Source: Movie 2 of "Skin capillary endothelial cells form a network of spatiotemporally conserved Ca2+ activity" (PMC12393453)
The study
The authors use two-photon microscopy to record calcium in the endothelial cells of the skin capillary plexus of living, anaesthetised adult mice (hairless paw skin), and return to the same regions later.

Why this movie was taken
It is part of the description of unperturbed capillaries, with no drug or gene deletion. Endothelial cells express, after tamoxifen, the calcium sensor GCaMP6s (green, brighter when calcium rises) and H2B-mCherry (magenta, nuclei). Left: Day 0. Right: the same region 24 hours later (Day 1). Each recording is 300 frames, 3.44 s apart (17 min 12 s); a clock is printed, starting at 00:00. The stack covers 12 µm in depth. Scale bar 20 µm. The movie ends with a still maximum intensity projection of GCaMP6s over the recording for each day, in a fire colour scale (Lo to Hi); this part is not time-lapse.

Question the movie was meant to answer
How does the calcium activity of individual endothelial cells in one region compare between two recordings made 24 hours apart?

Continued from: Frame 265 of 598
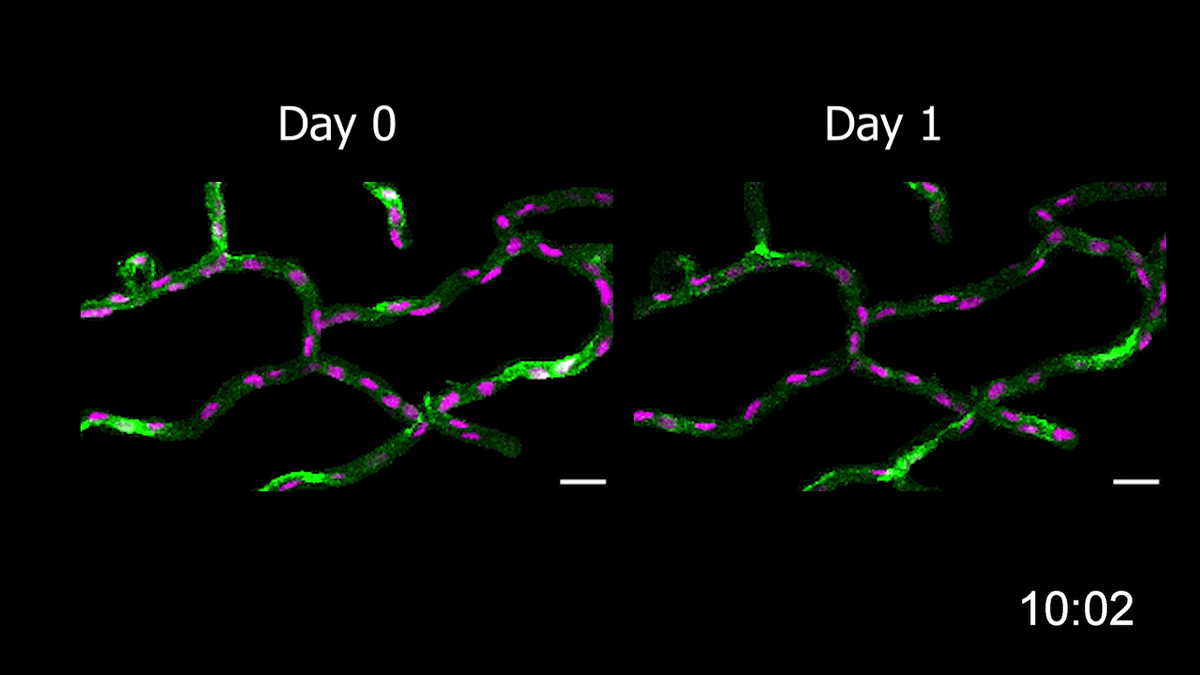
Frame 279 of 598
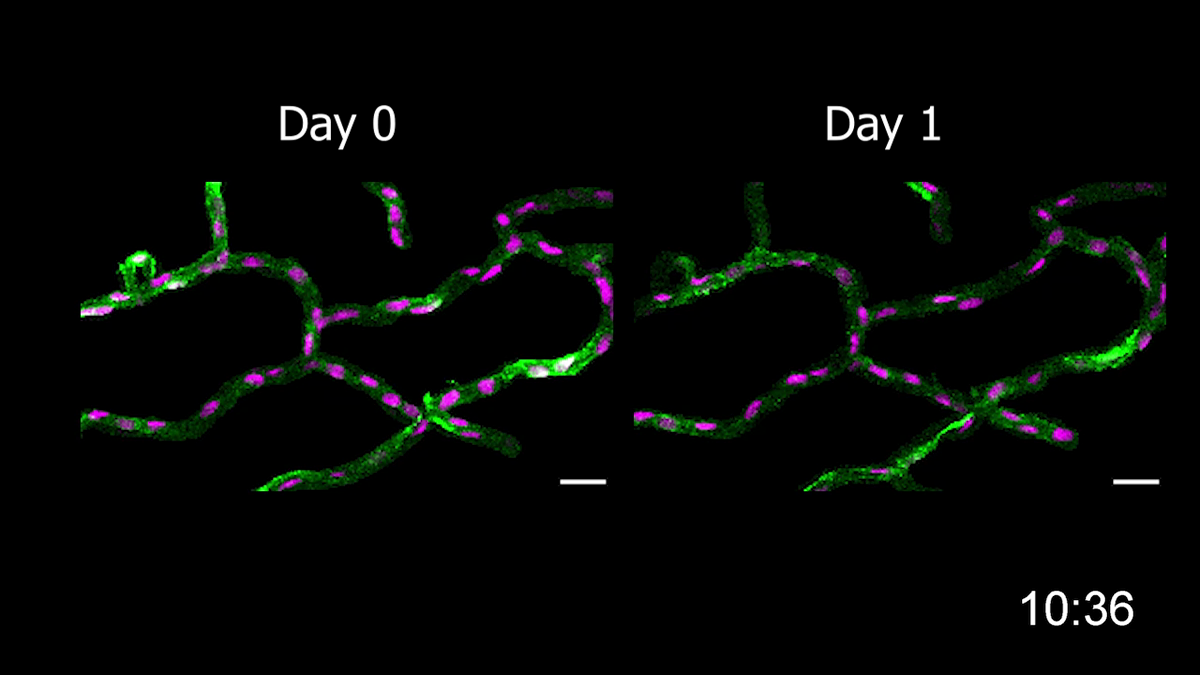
Neighbouring endothelial cells on Day 0 fire in close succession, yet each starts and clears on its own schedule. In the lower-left branch the outer cell is high at 09:58–10:02 and the inner one peaks at 10:08; a second nucleus lights up, so this is two cells in turn rather than one signal lengthening. Both are low by about 10:22. The bend cell rises only at 10:08 and is low by 10:15. It also overlapped the outer lower-left cell at 05:40, but different onset and decay argue against one shared trigger. The wall past the upper branch point is already falling from its 09:48 peak, while the cell on the loop side of that point peaks at 10:08. The loop cell holds a plateau to about 10:29, and the crossing climbs slowly to a maximum near 10:32, when the blunt branch spikes.

On Day 1, calcium peaks at the lower junction at 10:08 and falls there while a thin strip toward the crossing is still high at 10:26. This could be a wave passing along a long cell, or a neighbour firing next. The blunt branch falls by 10:22, just as the upper branch point rises again to 10:29. The isolated upper vessel starts another climb from 10:19, 2 min 42 s after its last onset. The curved segment stays high on both days.

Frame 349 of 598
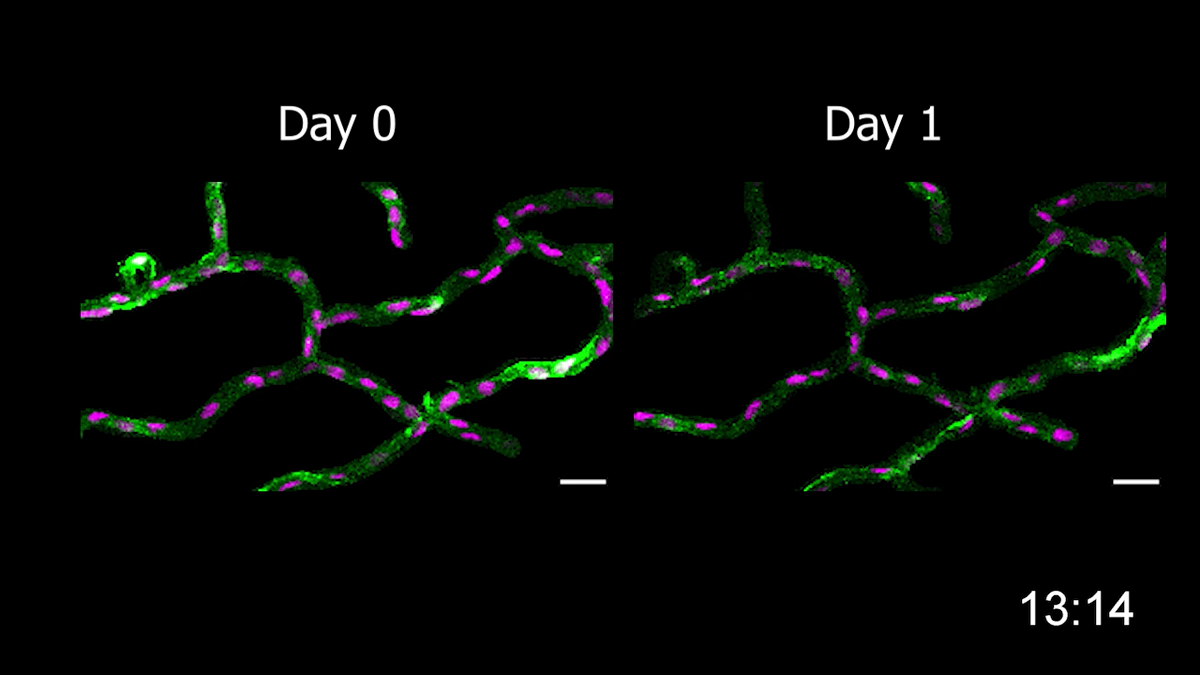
The isolated upper vessel keeps different calcium rhythms on the two days. On Day 0 its far end, fairly quiet for about a minute, fires again near 11:58, 12:23 and 12:47 and is mostly low by 13:14. This irregular flicker is its usual pattern there, and this time the blunt end barely responds, so the three-cell sweep at 09:20 was not repeated; coupling between these cells is probably weak and conditional. On Day 1 the same vessel holds one plateau from about 10:36 to 11:48 and then stays low.

Elsewhere on Day 0, calcium is high in turn in the side branch (11:10), a connecting-branch cell (11:41), the wall past the branch point and the bend (12:23–12:43), and the outer lower-left cell (12:54). The loop cell is high again at 13:14.

On Day 1, the outer lower-left cell fires twice, at 10:46 and 10:57, and the bend fires at 11:55 without a matching rise in the link. Beyond the lower junction calcium is high at 11:52–12:05, then at the junction at 12:19, consistent with local spread or sequential firing. In the curved segment the end nearer the crossing has faded, and a cell at the far end gives brief repeated spikes, the latest at 13:14, supporting more than one cell there; Day 0 stays high.

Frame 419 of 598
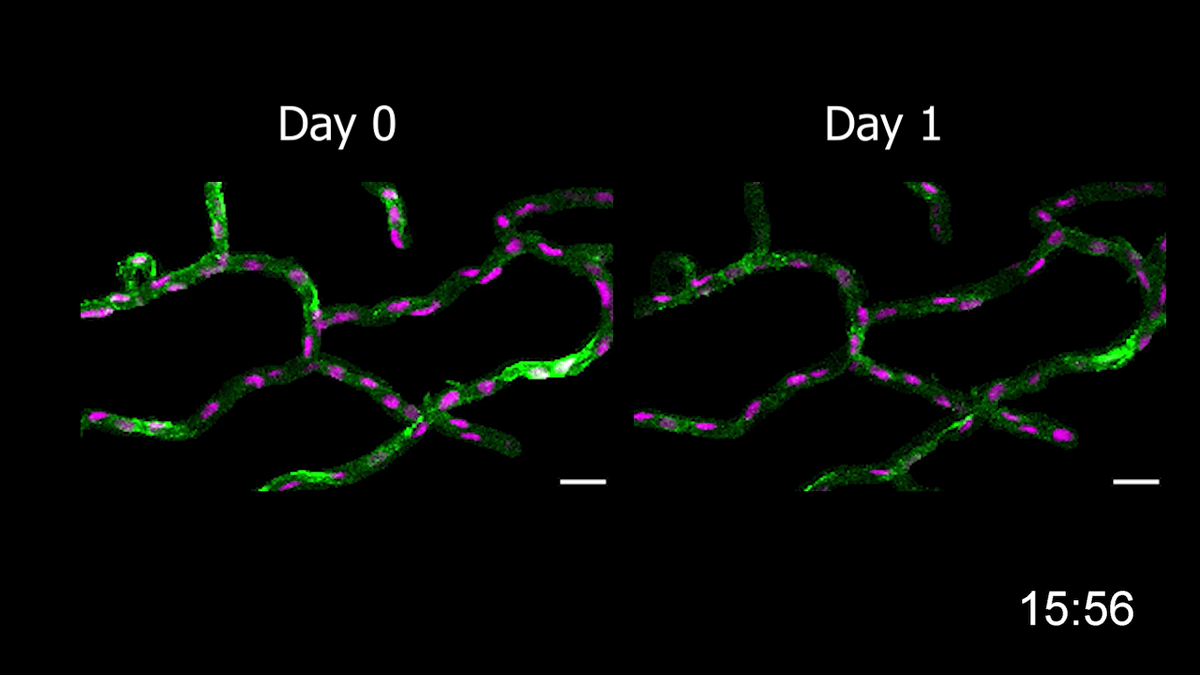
Neighbouring cells of the Day 0 connecting branch now fire together. After a small bright patch at 13:14–13:18, calcium floods two adjoining cells at 13:42–13:45, lighting both their nuclei, and reaches the next cell toward the left-hand junction by 13:49. All are low by 13:55. At 14:02 one of the pair fires again and its neighbour follows within a few seconds, and the stretch is quiet by 14:30. These cells usually fire separately, so this looks like a strong ER release in one that recruits the others, probably through gap junctions. On Day 1, one cell of the matching stretch shows a smaller rise at 14:40.

The loop cell on Day 0 declines slowly from its plateau to about 13:55, peaks again at 14:09 and is high once more at 15:39. On Day 1, part of the loop brightens faintly at 15:28, so the loop is weakly active there. The Day 1 isolated vessel holds another plateau from 13:31 to 14:54, beginning about three minutes after its last onset. The cell beyond the Day 1 lower junction is high at 15:28 but low by 15:56.

Late on Day 0, the bend rises along one edge, and the inner lower-left cell is high by 15:52. The curved segment is slowly brightening on Day 0, whereas on Day 1 its end nearer the crossing has declined, so raised calcium there is not fixed.

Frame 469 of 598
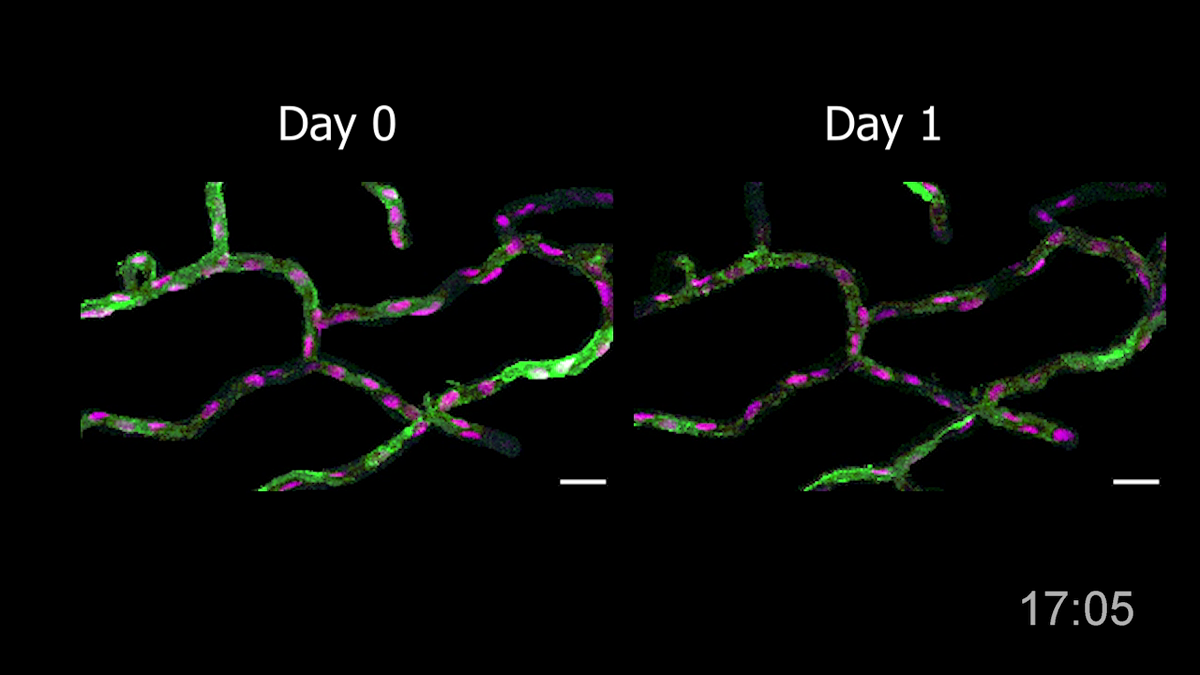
On Day 1, calcium activity shifts along short stretches of capillary while the rest of the network stays at its own level. In the isolated vessel, calcium rises sharply at the blunt end at 16:06–16:13, almost fourfold above its rest, and fades over about 40 s; the far end floods from 16:41. That looks like a handover, but the far end has begun a plateau every 2 min 42 s to 3 min 12 s since 02:00, and this one falls exactly on schedule, so coincidence is the simpler reading. The branch is also high around the lower junction at 16:13, weaker toward the crossing, and falls by 16:34; the cell beyond the junction, low at 15:56, is high again by 17:01. The link is high from 15:52 to about 16:20, then clears.

On Day 0, the lower-left cells subside by 16:54 after a few small rises, and the branch just below the crossing is high around 16:41. In the curved segment, the next cell farther from the crossing switches on at 16:41: its nucleus lights with it, after staying low for nearly the whole recording. A high-calcium stretch can therefore recruit a neighbour, or that neighbour fires independently beside it.

Live recording stops at 17:05; the later, broader signal is a blend into the projection, not calcium rising everywhere.

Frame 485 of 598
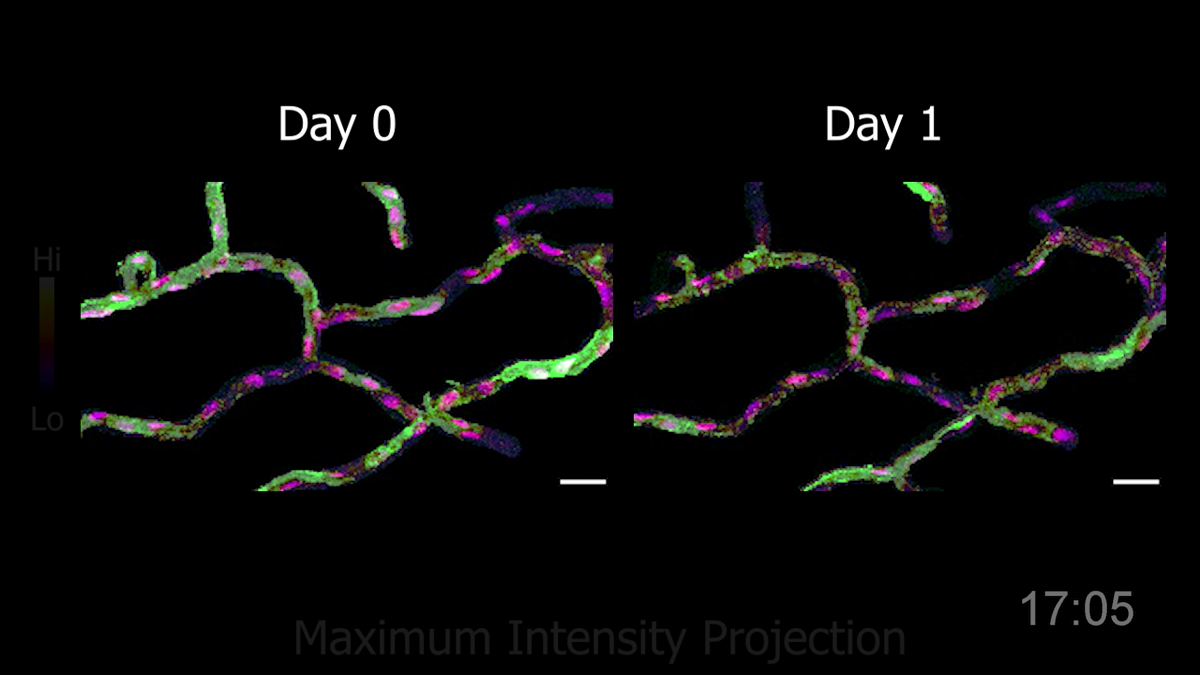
The endothelial cells do nothing new here: the clock stays at 17:05 while the last live frame blends into the maximum projection, so the broadening GCaMP6s signal is not a network-wide calcium wave. The emerging pattern begins to show the highest calcium each site reached during the recording, whenever that happened.

Even half-blended, it fits the live record. On Day 0 the side branch, bend and small loop stand out, all sites that fired repeatedly, while on Day 1 the side branch stays dim. The curved segment is strong on both days. The vessel leaving the upper right looks low on both days, as it was throughout, so weak activity may also persist. Cells just beyond the left-hand junctions toward the lower left are low on Day 0 but include one that spiked several times on Day 1, near 01:19 and 02:55 for example. This remains provisional, because a peak does not separate one spike from many, and sensor expression may differ between cells.

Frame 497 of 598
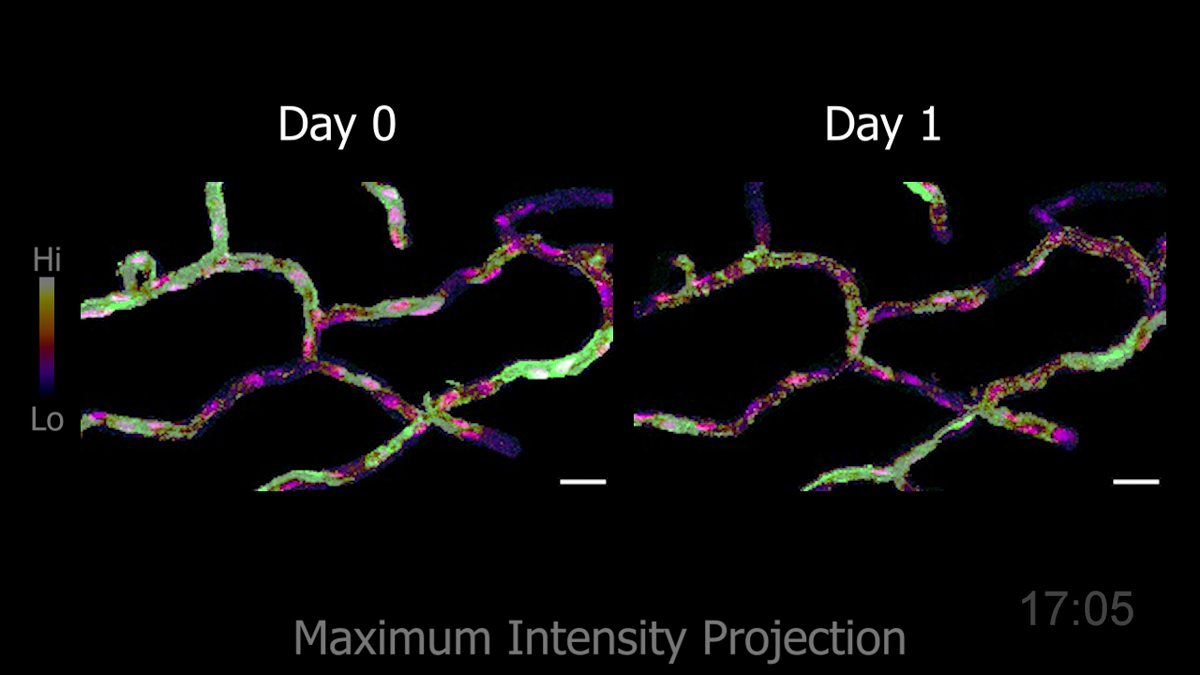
The endothelial cells have not changed: the clock remains at 17:05, and only the maximum projection is becoming clearer over the last live frame. Along the connecting branch, a stretch that reached high calcium lies directly beside one that stayed low, and the same step appears on both days. This fits neighbouring cells keeping different activity levels, probably through differences in IP3 signalling or calcium entry, with limited spread between them. Unequal GCaMP6s expression could also contribute.

The match is still partial. The side branch peaks high only on Day 0, and the stretch from the left-hand junctions toward the crossing also looks weaker on Day 1. That second difference rests mainly on one ten-second spike at 02:45 on Day 0, so it could be chance within a short recording rather than a changed cell. Just beyond the junctions toward the lower left, Day 1 instead reaches intermediate levels. The vessel leaving the upper right remains low on both.

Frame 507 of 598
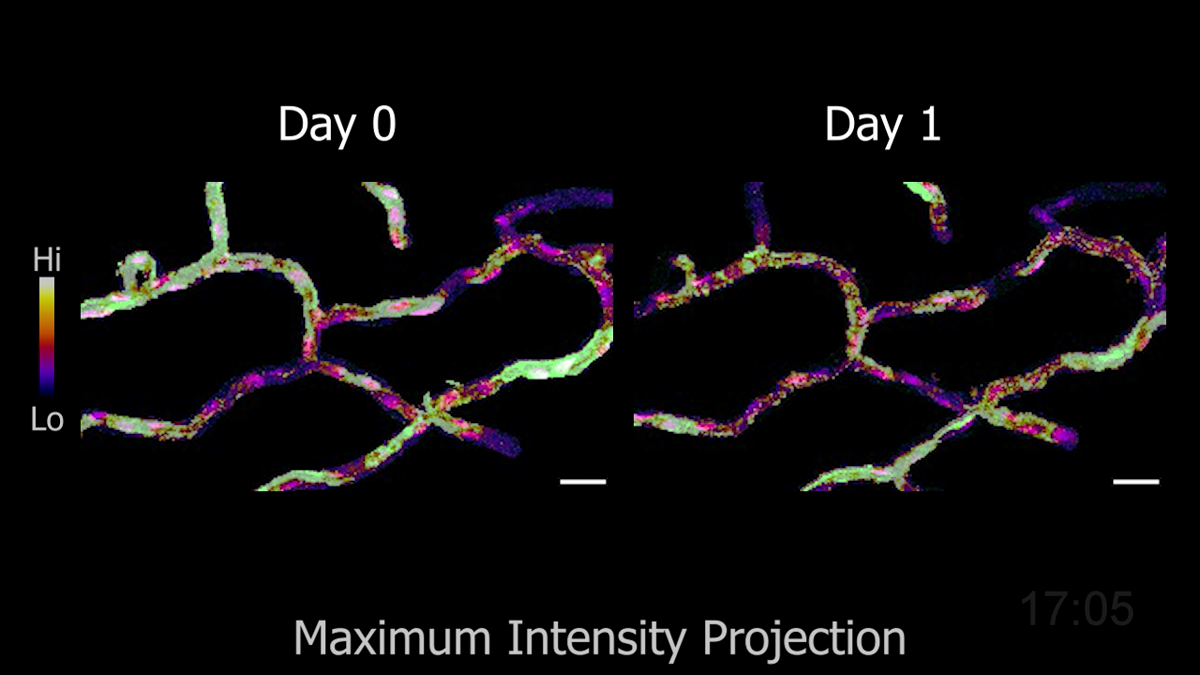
The endothelial cells show no new activity: the clock is fading at 17:05, and each site's peak level is unchanged from the previous view. The pattern still contains a trace of the last live frame, including H2B-mCherry nuclei, so small bright spots should not yet be read as calcium peaks.

One difference is worth adding. On Day 0, the branch from the crossing to the lower junction has a low stretch between two high ones, whereas on Day 1 high peaks run along nearly all of it, in keeping with the flood recorded there in the first two minutes. The blunt branch also peaks higher farther out on Day 1. The side branch changes the other way, so the differences are not one shift in the whole network. They need not be changes in calcium signalling either. On Day 1 the side branch has lost its visible nuclei and its resting GCaMP6s signal is only about a third of Day 0, while a nucleus has appeared at the tip of the blunt branch. A tilted or shifted optical section would give this pattern, dimming one side and revealing more of the other, so depth is the likelier explanation for these two branches.

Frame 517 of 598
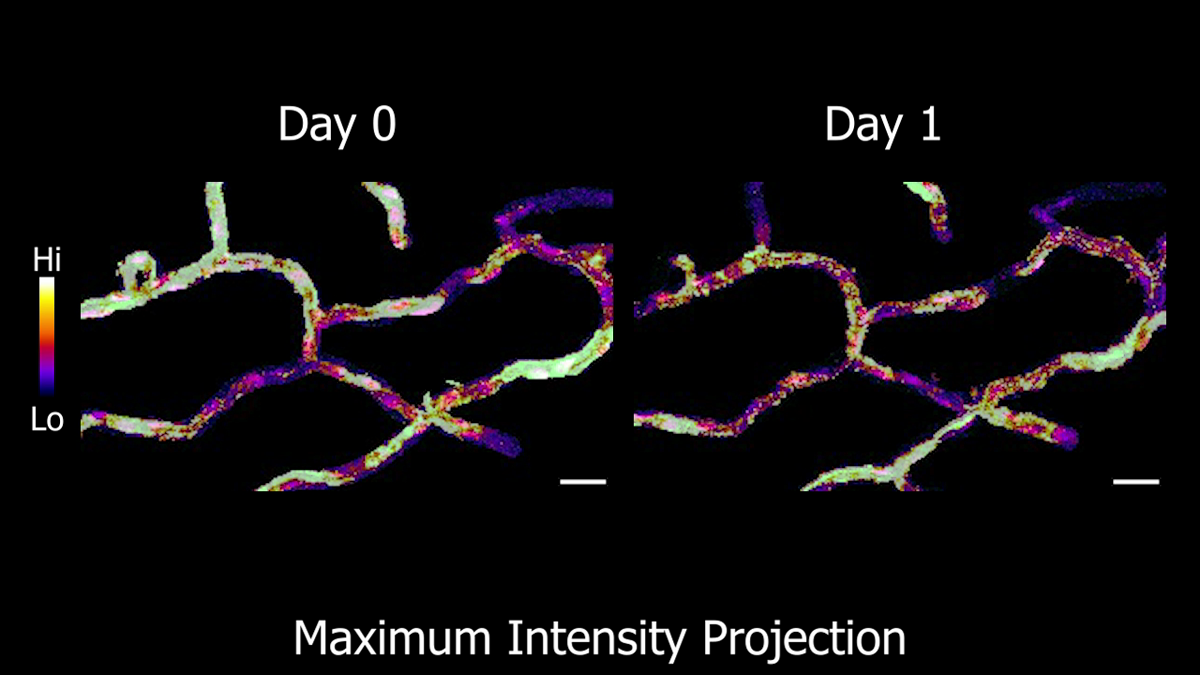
The endothelial cells show no new activity: the clock has gone, and each site keeps the same peak calcium level on both days. The green-tinted pattern still seems to carry a trace of the live image, so its fine detail remains provisional.

The isolated upper vessel adds one comparison. On Day 0 it reached high calcium along its visible length, whereas on Day 1 the far end peaks high but the blunt end only reaches low to intermediate levels. Relative to its own rest, however, the blunt end rose almost fourfold on Day 1 at 16:10, not far from the four- to fivefold rise on Day 0 at 09:20. Its nuclei are also much fainter on Day 1. The weaker peak therefore probably reflects part of that end leaving the imaged depth rather than less IP3-driven release or calcium entry. In both recordings the blunt end had one large event in 17 minutes while the far end was active many times, so the contrast between the two ends persists.

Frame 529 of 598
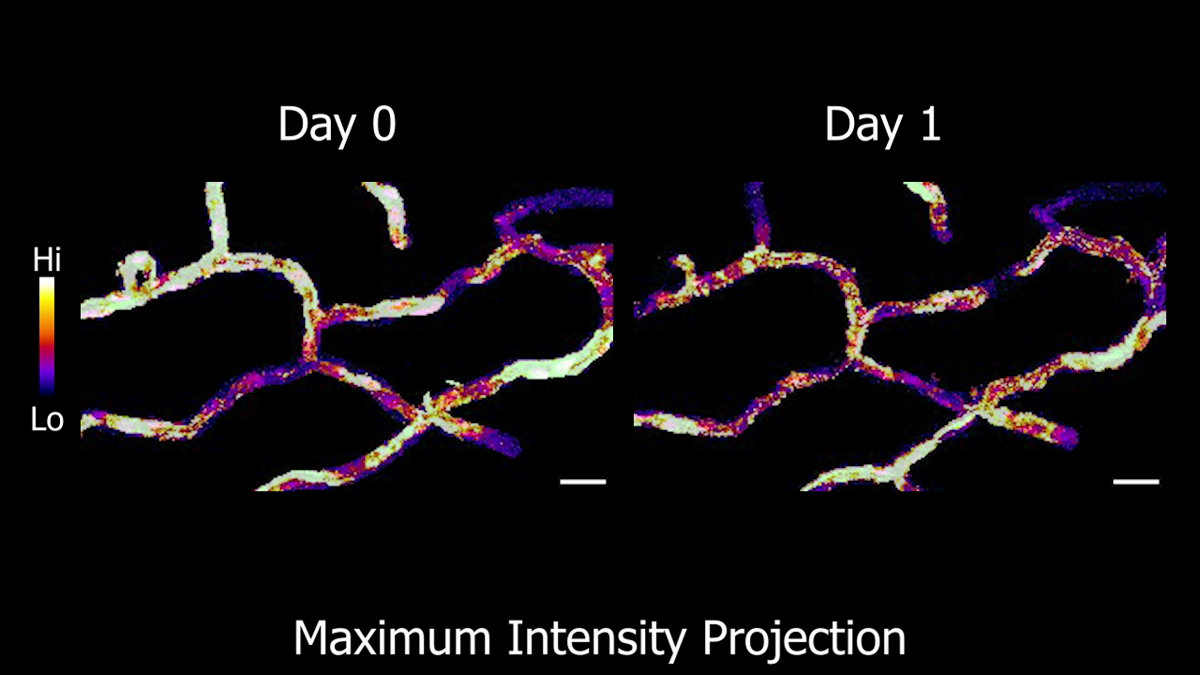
The endothelial cells show no new activity, and each site's peak calcium is unchanged as the last trace of the live frame fades.

The outer lower-left cell is one of the clearer matches: it reaches high GCaMP6s levels on both days, and its nuclear signal is raised for about 15% of each recording. Its inner neighbour, nearer the left-hand junctions, fires on both days but peaks about half as high on Day 1. The upper left differs more. The far-left cell, small loop, side branch and bend all peak near the top of the scale on Day 0, but are patchy or low on Day 1. Because these sites adjoin one another, neighbouring cells may have shared a change in local signals that drive IP3 production or calcium entry. Their nuclei are also missing or dimmer on Day 1, however, and their resting signal is lower, so a slight tilt of the tissue probably explains much of the change. The maximum also cannot show how often each cell fired.

